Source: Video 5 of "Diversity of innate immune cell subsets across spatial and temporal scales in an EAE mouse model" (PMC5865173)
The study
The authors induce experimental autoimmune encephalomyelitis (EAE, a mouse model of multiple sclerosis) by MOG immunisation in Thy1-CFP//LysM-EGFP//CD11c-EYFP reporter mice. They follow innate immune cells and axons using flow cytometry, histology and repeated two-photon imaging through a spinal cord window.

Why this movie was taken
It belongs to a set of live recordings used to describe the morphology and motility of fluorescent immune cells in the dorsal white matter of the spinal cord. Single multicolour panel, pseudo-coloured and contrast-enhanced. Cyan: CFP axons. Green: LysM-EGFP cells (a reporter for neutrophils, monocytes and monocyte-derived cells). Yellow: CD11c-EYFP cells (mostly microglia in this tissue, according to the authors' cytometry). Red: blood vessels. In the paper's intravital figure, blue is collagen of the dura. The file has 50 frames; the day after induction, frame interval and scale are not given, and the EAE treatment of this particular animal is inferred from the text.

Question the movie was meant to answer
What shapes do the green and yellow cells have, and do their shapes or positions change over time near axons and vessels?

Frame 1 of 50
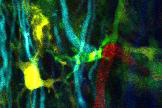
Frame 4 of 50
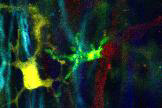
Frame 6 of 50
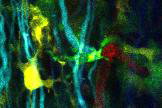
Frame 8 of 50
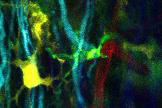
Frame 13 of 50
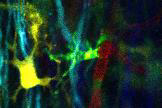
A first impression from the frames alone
A rimmed hollow becomes sharper in the upper CD11c-EYFP cell, as a vacuole or phagocytic cup might. Seen: frames 1-8 show a broad, pale, granular region beside the bright lobe. Frames 21-25 show a lobed body with no clear ring. Frames 27-33 show a dark hollow with a partial rim, and frame 50 shows the most complete ring. The axons are sharp in all of these groups. Known: activated microglia in EAE can contain phagocytic vacuoles, and cytosolic EYFP normally also enters the nucleus. Inference: a vacuole, a closing cup, or processes wrapping an unlabelled object such as a myelinated fibre. Cargo is not visible.

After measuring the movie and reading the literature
Microglia-like cell thickens around a persistent pale spot
In the spinal cord of a mouse with an MS-like disease, one labelled immune cell (probably microglial) changes shape over about 13 minutes, so that a broad pale area shrinks to a small, partly rimmed spot; whether that spot is a swallowed object, a gap between folds, or the nucleus was not tested.

This rests on one cell in one movie, and the test that would identify the hollow (a z-stack series with myelin, nuclear and lysosomal labels) cannot be run on this file. The movie was made to show a green ramified cell whose branches stay still for 13 minutes on day 21.

The first reader saw a hollow sharpening into a ring in the upper yellow cell. That wording fails. A clear left rim (at least 15 units) occurs in 3 of 12 late frames but also in 2 of 10 early ones. The ring score has no time trend, the spot does not darken (floor 110 and 114), and only frame 50 has a nearly complete ring.

Something else does change. At matched focus, a broad pale zone between lobes gives way to a small pale spot at the left edge. The upper lobe is brighter in 12 of 12 late frames than in any early frame, and the haze above it dimmer in 12 of 12; bright area exceeds the early maximum in 11 of 12 and the right wall in 9 of 12.

Is this the cell or the focal plane? The evidence is mixed. One slow component of the right-hand field tracks time almost perfectly, and controlling for it removes the bright-area and right-wall trends, leaving the upper lobe and haze. Components taken from axons alone leave all four (0.62 to 0.88 in size). The map of time slopes is strongest in this cell: 35% of its pixels change clearly, against 5% in the lower yellow cell and 3-5% of cyan pixels in the left and central axons; elsewhere, slopes lie mainly on immune-cell structures. So the slow component is at least partly cells moving, and reshaping is likely (about 80%), with drift not excluded.

The identity of the hollow is inference. A fold or gap fits the weak left rim; Movie 2 shows loops between processes. A phagosome is reasonable because the paper marks dark and cyan inclusions in yellow cells, but no cargo colour is seen here. A nucleus is possible. No hollow forms in the four other movies opened; Movie 1's rings are static.

The source paper already says yellow cells change shape in real time, citing this video, and that about 15% hold inclusions; Supplementary Figs 4-6 add nothing on this cell. Microglial phagocytic cups averaging 8.5 minutes are published from spinal slices. What is left is one more example of known behaviour, with unresolved meaning.

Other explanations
Phagosome, cup or vacuole (about 25%). For: rimmed round hollow in frames 33, 42, 50; source paper shows dark and cyan inclusions in EYFP+ cells. Against: no cargo colour (hollow RGB 94,121,19), no stepwise closure, spot present early.

Unlabelled or dim nucleus (about 15%). For: constant floor, persistent spot. Against: soluble EYFP normally enters nuclei (established knowledge); lower cell shows none, but it is saturated.

Focus drift or local tilt alone (about 15%). For: ring score follows focus; right-field similarity falls 0.966 to 0.941 with lag; right-field component removes bright-area and right-wall trends. Against: axon-only controls leave all four trends; slope map is confined mainly to immune cells.

Display clipping or bleaching: unlikely; at most 38 saturated pixels in this cell, and it brightens.

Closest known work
Nearest: PMC5865173 (source, opened) already reports yellow-cell shape change, citing this video, and inclusions. Left as new: only the minute-scale course in one cell.

PMC7250868 (opened): two-photon spinal microglia, phagocytic cups averaging 8.5 min when activated. Differs: slices, nerve injury, volumes, many cups.

PMC4872227 (opened): same LysM-EGFP//CD11c-EYFP reporters; red tumour inclusions in about 30% of EYFP+ cells. Differs: glioblastoma, labelled cargo.

PMC7824803 (opened): same triple reporter after spinal injury; nothing on hollows in the passages read.

PMC4553390, PMC9674339 (not opened; abstracts): live microglial engulfment in zebrafish.

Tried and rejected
Progressive ring closure. Cargo colour: none. Hollow forming de novo: same floor early. Hollow forming elsewhere: 0 of 4 movies. Pure focus change: disfavoured, not excluded. No micron size claimed; scale not given. About 16 s per frame assumes even sampling over 13 min.

